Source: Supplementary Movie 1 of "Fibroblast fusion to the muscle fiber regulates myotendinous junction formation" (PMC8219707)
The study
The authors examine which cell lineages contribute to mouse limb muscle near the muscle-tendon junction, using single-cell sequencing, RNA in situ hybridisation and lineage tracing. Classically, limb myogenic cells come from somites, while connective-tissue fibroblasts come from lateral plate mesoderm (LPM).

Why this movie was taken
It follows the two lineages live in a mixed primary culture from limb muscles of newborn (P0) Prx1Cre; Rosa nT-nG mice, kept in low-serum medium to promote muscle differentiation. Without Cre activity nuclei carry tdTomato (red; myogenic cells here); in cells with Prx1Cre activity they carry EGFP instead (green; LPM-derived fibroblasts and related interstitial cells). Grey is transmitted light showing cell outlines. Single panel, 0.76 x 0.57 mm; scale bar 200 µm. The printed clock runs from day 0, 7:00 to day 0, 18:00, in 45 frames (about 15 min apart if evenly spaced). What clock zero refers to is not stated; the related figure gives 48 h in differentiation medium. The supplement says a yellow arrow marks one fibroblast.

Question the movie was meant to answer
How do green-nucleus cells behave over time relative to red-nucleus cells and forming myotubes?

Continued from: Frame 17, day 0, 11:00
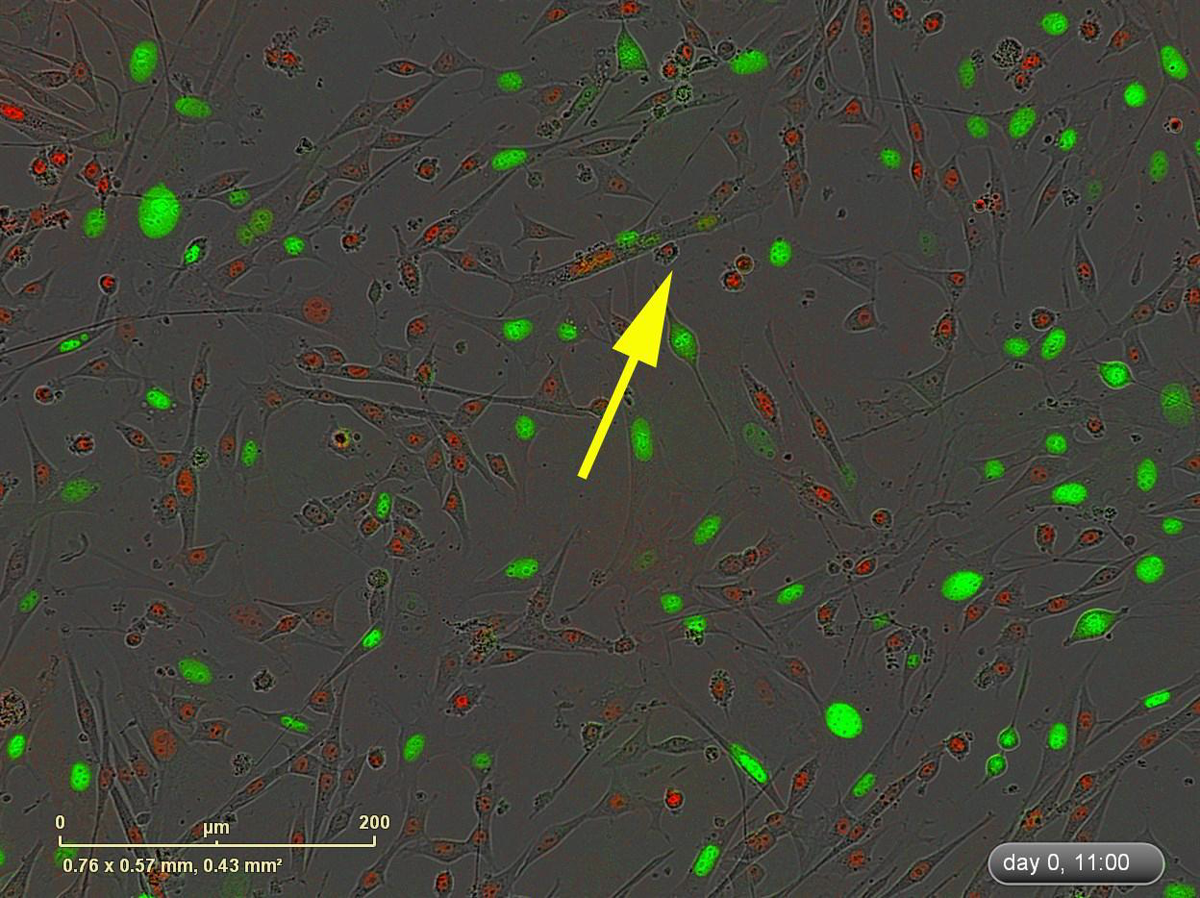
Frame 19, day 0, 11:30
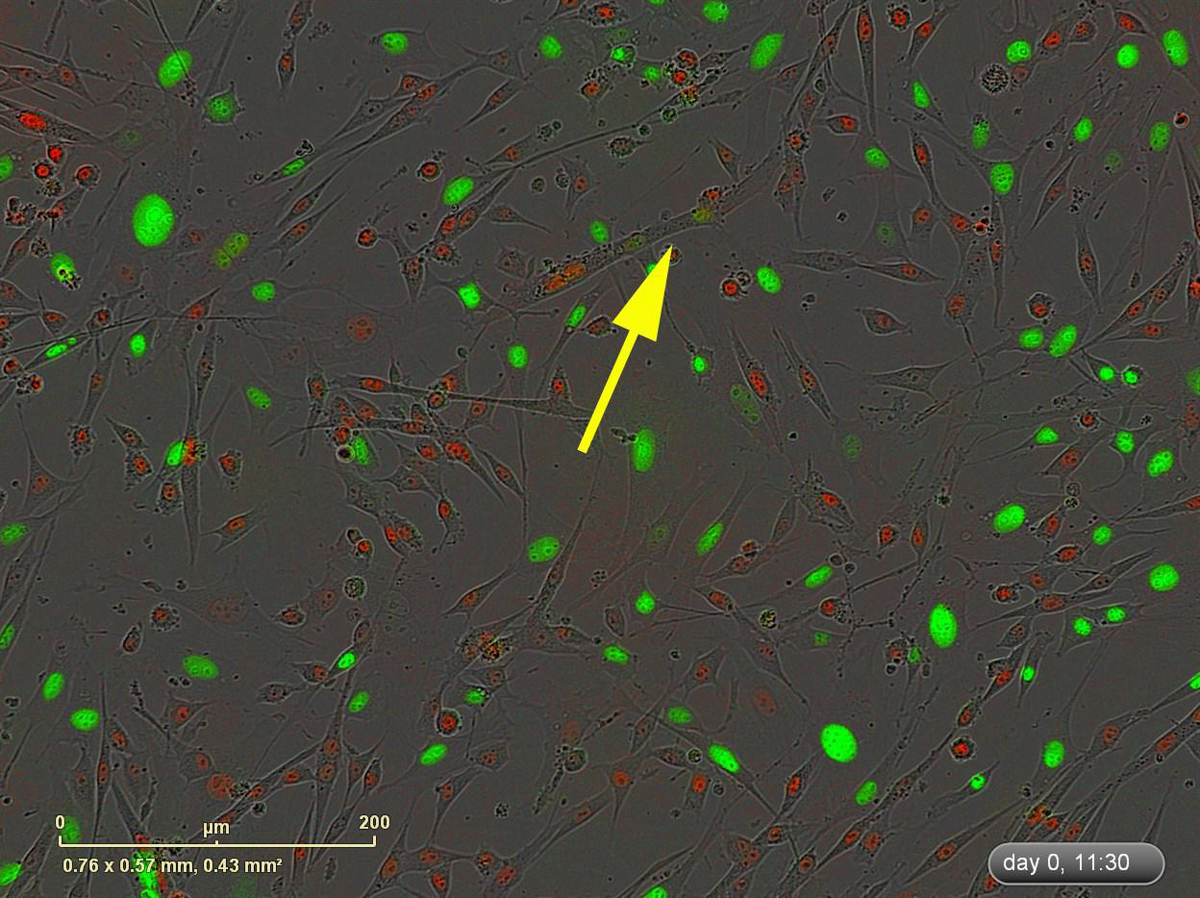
The myotube's nuclei are spreading apart, and every one of them now carries both reporters. The packed nuclei travel about 18 µm toward their end of the fibre, the arrowed nucleus follows by about 10 µm, and its former partner in the arm hardly moves. Elongation or motor-driven spacing in shared cytoplasm could produce this; cells on the surface could move differently too, but they would not share label.

The brighter EGFP nucleus that overlapped the row has moved clear, so it was only touching. The packed nuclei nevertheless keep their raised EGFP share, about 0.3 against about 0.18 in most single tdTomato cells, so the gain was not that neighbour's overlap. The arrowed nucleus has meanwhile become more mixed, its EGFP share falling to about 0.62. The nuclei nearest it carry the most EGFP, as import from a local source would predict.

EGFP cells divide at several sites, including two toward the right and one just below the fibre. One daughter from that last division is probably the small EGFP nucleus now beside the fibre, bringing new LPM-derived cells into contact.

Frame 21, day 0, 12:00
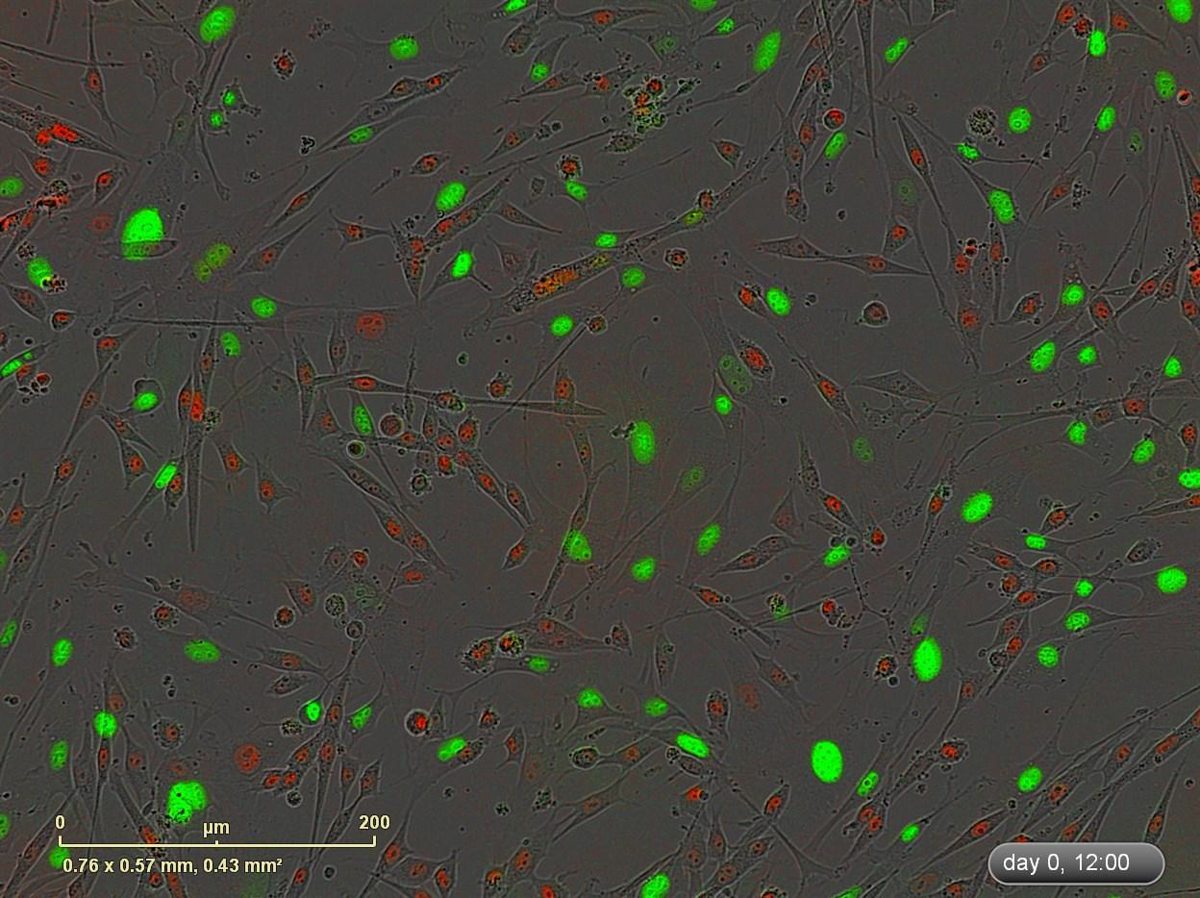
The fibre's nuclei keep redistributing, and the arrowed nucleus, now carrying both reporters, has joined the end of the packed row. It travels about 25 µm along the fibre at a steady pace, overtaking the row's own drift of roughly 6–7 µm. The other mixed-label nucleus shifts a similar small distance and stays in the fibre's narrower arm, so the gap between them widens. Motor transport in shared cytoplasm would allow such independent movement, and the row keeps its raised EGFP share, which supports incorporation. Membrane continuity is still not resolved directly.

A neighbouring LPM-derived cell shows what contact without fusion looks like. The small EGFP nucleus just below the fibre, probably a recent daughter, lies on it at 11:45 and at its opposite edge by 12:00, as expected of a cell crawling across. It remains strongly EGFP-positive and gains no tdTomato.

Proliferation continues: the upper-left EGFP cell with spread label at 11:30 is two small nuclei by 11:45, while daughters at the right move apart.

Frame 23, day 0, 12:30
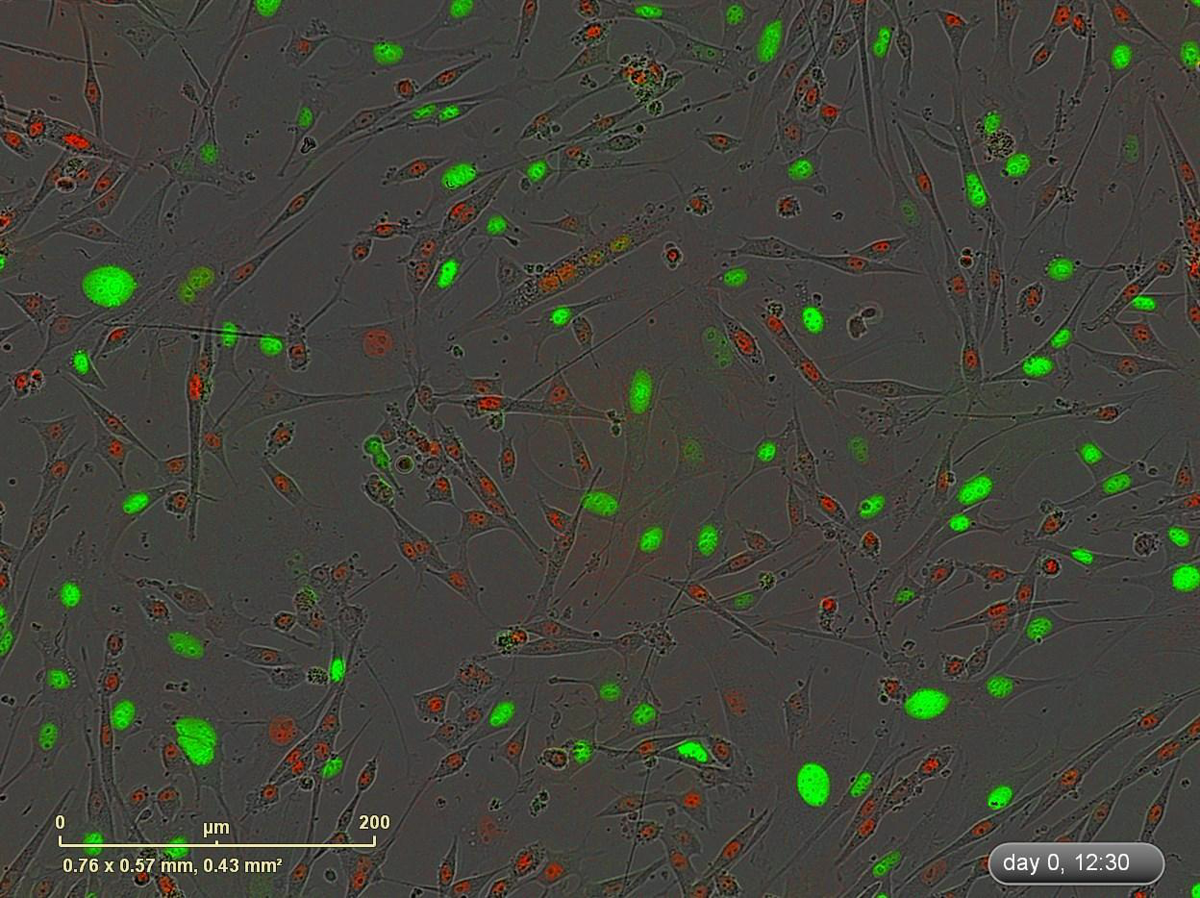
The myotube has pulled in its narrow arm again, and the mixed-label nucleus there has moved back toward the others, as a nucleus inside the fibre should. It travels about 45–50 µm along the fibre in 30 minutes, slightly less than half by 12:15, and by 12:30 lies at the end of the packed row, which stays nearly still. Small rounded cells next to the arm hardly move, so a general drag on the surroundings is unlikely. Cytoskeletal retraction and motor transport in shared cytoplasm could both drive this.

The row shows a gradient of label rather than two separate populations. EGFP's share is about 0.5 in the nucleus nearest the arm, 0.44 in the arrowed one and 0.3 in the two farthest, against about 0.18 in most single tdTomato cells. No strongly EGFP-positive cell lies over the row, so overlap does not explain it; EGFP made from an LPM-derived genome and imported most by nearby nuclei would.

By contrast, a strongly EGFP-positive neighbour crawls about 65 µm away, behaving as an unfused fibroblast. Above the fibre, one EGFP nucleus has probably divided, leaving two small adjacent nuclei.

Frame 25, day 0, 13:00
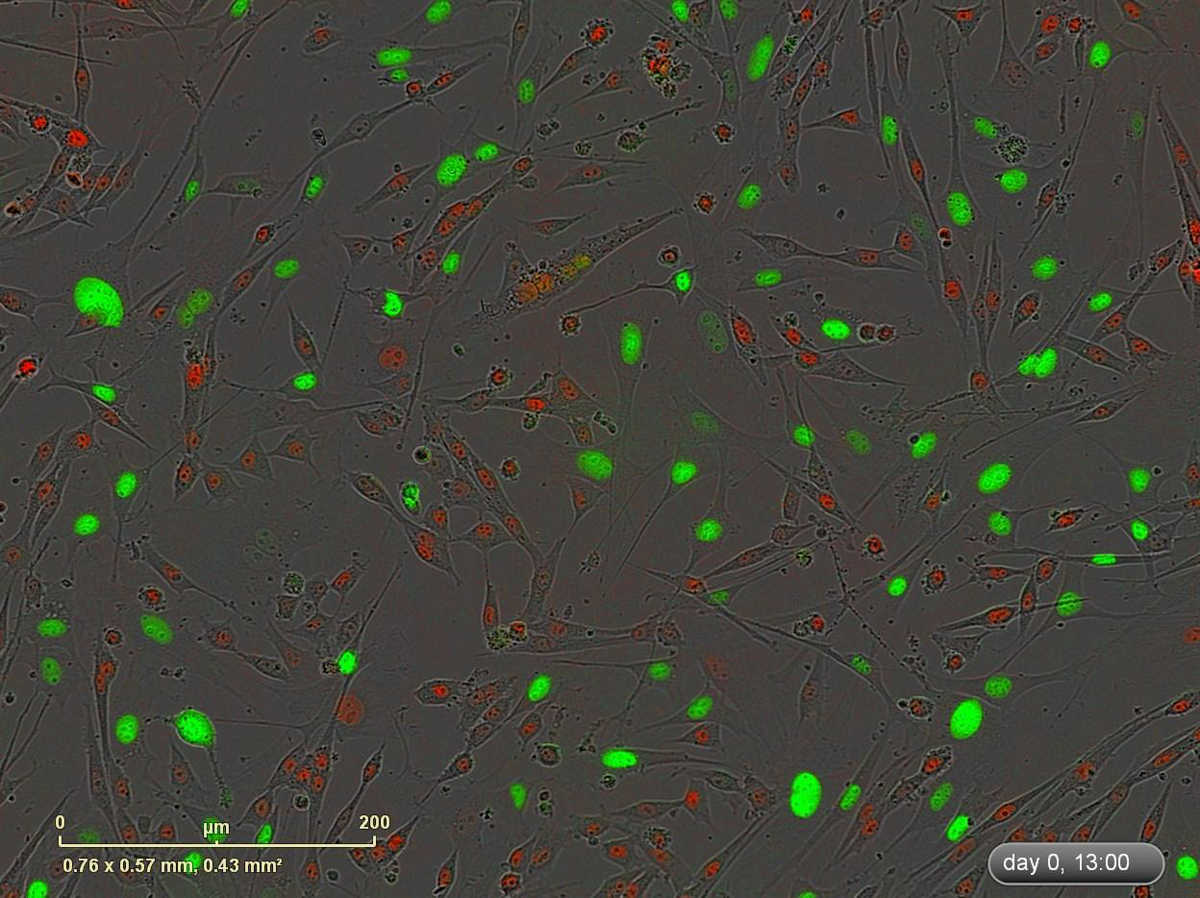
The myotube's arm extends and then pulls back, while its nuclei move steadily away from it, so nuclear travel is not simply tied to the arm. The arm looks longer and thinner at 12:45, yet the nuclei already move the opposite way; by 13:00 the tip has retracted about 25 µm and they continue. Over 30 minutes the two nuclei nearest the arm travel about 20–25 µm and the more tdTomato-rich ones about 15 µm, so the row tightens from about 50 to 38 µm. Motors pulling nuclei along microtubules in shared cytoplasm would fit; retraction may have helped in the second half.

EGFP remains most evident in the nuclei nearest the arm (share about 0.4–0.5) and weaker farther along the row (below 0.3). Nuclear proteins can enrich near the nucleus encoding them, so this gradient probably reflects local sharing from the LPM-derived nucleus.

The strongly EGFP-positive cell beside the fibre instead crawls away, probably about 80 µm and mostly by 12:45, trailing a long process. At the right, two EGFP nuclei converge until they touch, so this close pair arose by migration, not division.

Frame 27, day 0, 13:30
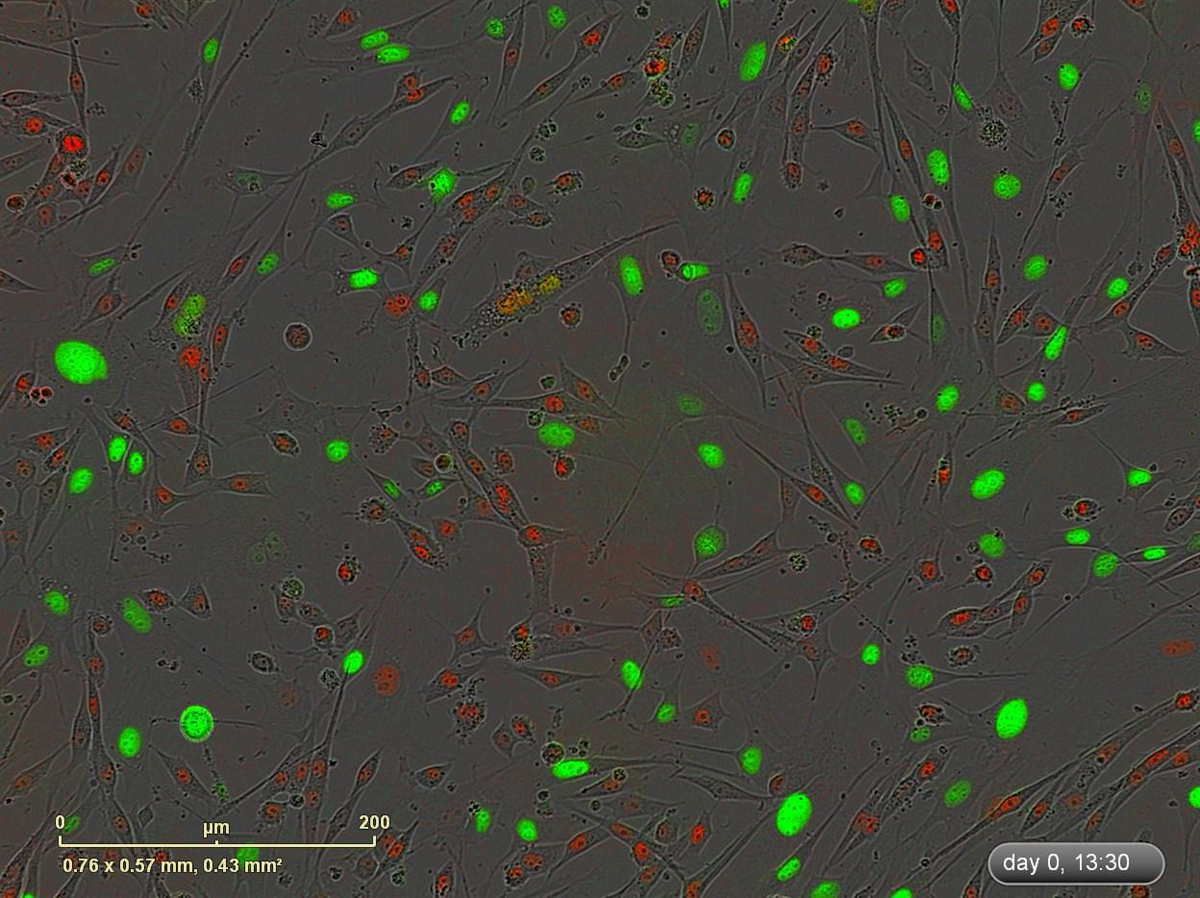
The myotube is lengthening, and its nuclei move as a group with the advancing broad end. The arm's tip stays nearly fixed while the two mixed-label nuclei travel about 20–25 µm away from it and the tdTomato-rich nuclei nearly as far, so the row stays compact. Cytoskeletal extension and motor transport in shared cytoplasm could both contribute. Mixed label persists throughout the shift, supporting incorporation of an LPM-derived nucleus, though membranes remain unresolved.

Other contacts stay temporary: the two EGFP nuclei that touched at the right are now about 30 µm apart. Another EGFP cell crawls roughly 40 µm to the arm's edge, a new neighbour with no sign of fusion.

Both lineages may be cycling. An EGFP cell below and left of the fibre forms two small nuclei by 13:15, and another, at lower left, rounds up with its label spread. Farther left, a spindle-shaped tdTomato cell shortens, then rounds by 13:30, probably entering mitosis, although detachment or early death is possible.

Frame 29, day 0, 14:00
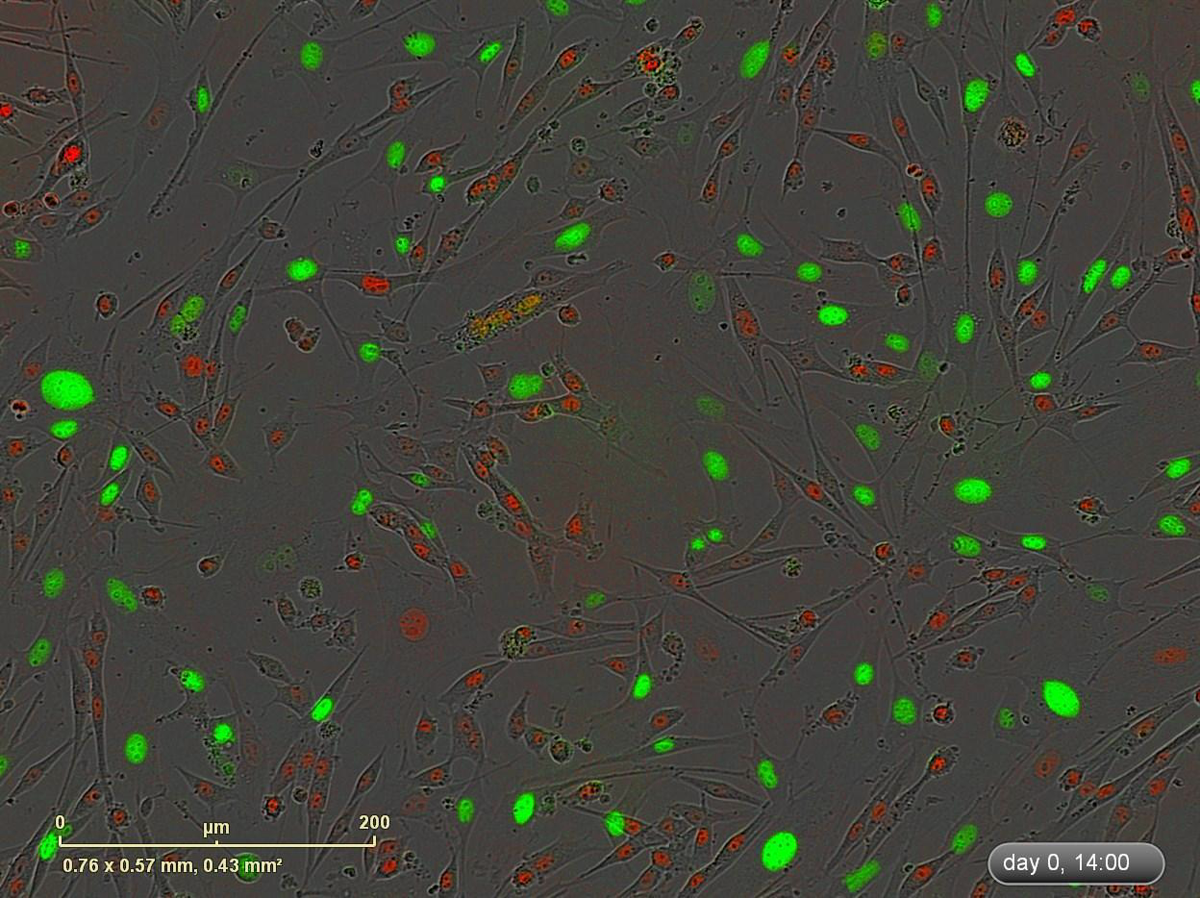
The myotube's arm collapses and partly regrows while its nuclei keep moving together as a row, so the previous lengthening has reversed. The tip pulls in by roughly 60–70 µm by 13:45, then about 30 µm re-extends by 14:00, while the nuclei drift steadily about 17–23 µm toward the opposite end. Release of the tip's adhesions and contraction would explain the collapse; steady nuclear drift through both phases suggests motor transport in shared cytoplasm as well.

EGFP is becoming even along the row. Its share is now about 0.4 in every nucleus, whereas at 13:00 it ranged from under 0.3 to 0.5. Continued export, import and new synthesis in one syncytium would level the labels this way.

The strongly EGFP-positive cell near the arm crawls about 45 µm across the place the tip vacated to the other side, another contact without visible fusion.

Both lineages are dividing. The rounded EGFP cell at lower left becomes two daughters about 40 µm apart, and another EGFP cell below and right of the fibre yields a close pair. The rounded tdTomato cell left of the fibre becomes two small cells, making mitosis more likely than death and suggesting that some myogenic cells have not left the cycle.

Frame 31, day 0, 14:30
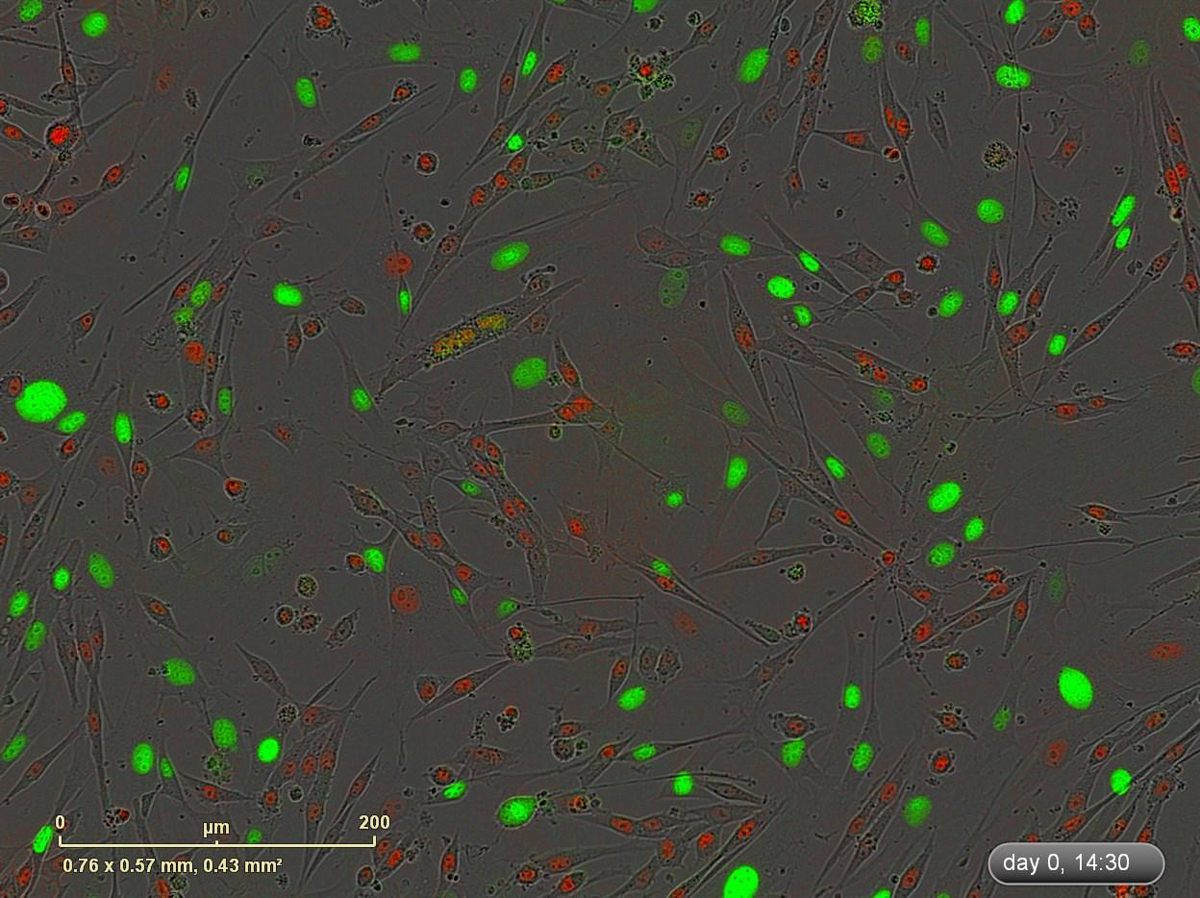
The myotube is now moving lengthwise as a unit, carrying its mixed-label nuclei with it. Over 30 minutes the leading tip advances about 35–40 µm, while the opposite arm and the nuclear row shift about 25–30 µm, with the row moving at a steady pace. Traction at the front plus release and contraction behind would explain this without separate motor transport. Both reporters stay evident along the row, supporting a shared syncytium with an LPM-derived contribution. Joint movement alone is weak evidence, though: a small tdTomato cell beside the arm follows about 20 µm, probably by adhesion.

Farther right, a rounded tdTomato cell moves roughly 30 µm and lines up end to end with a slender body holding two tdTomato nuclei, perhaps preparing to fuse; the membranes are unresolved.

EGFP cells remain motile. The recent daughters below and right of the myotube separate from about 13 to 45 µm, while at the right another crawls about 35 µm to a neighbour, trailing a long process.

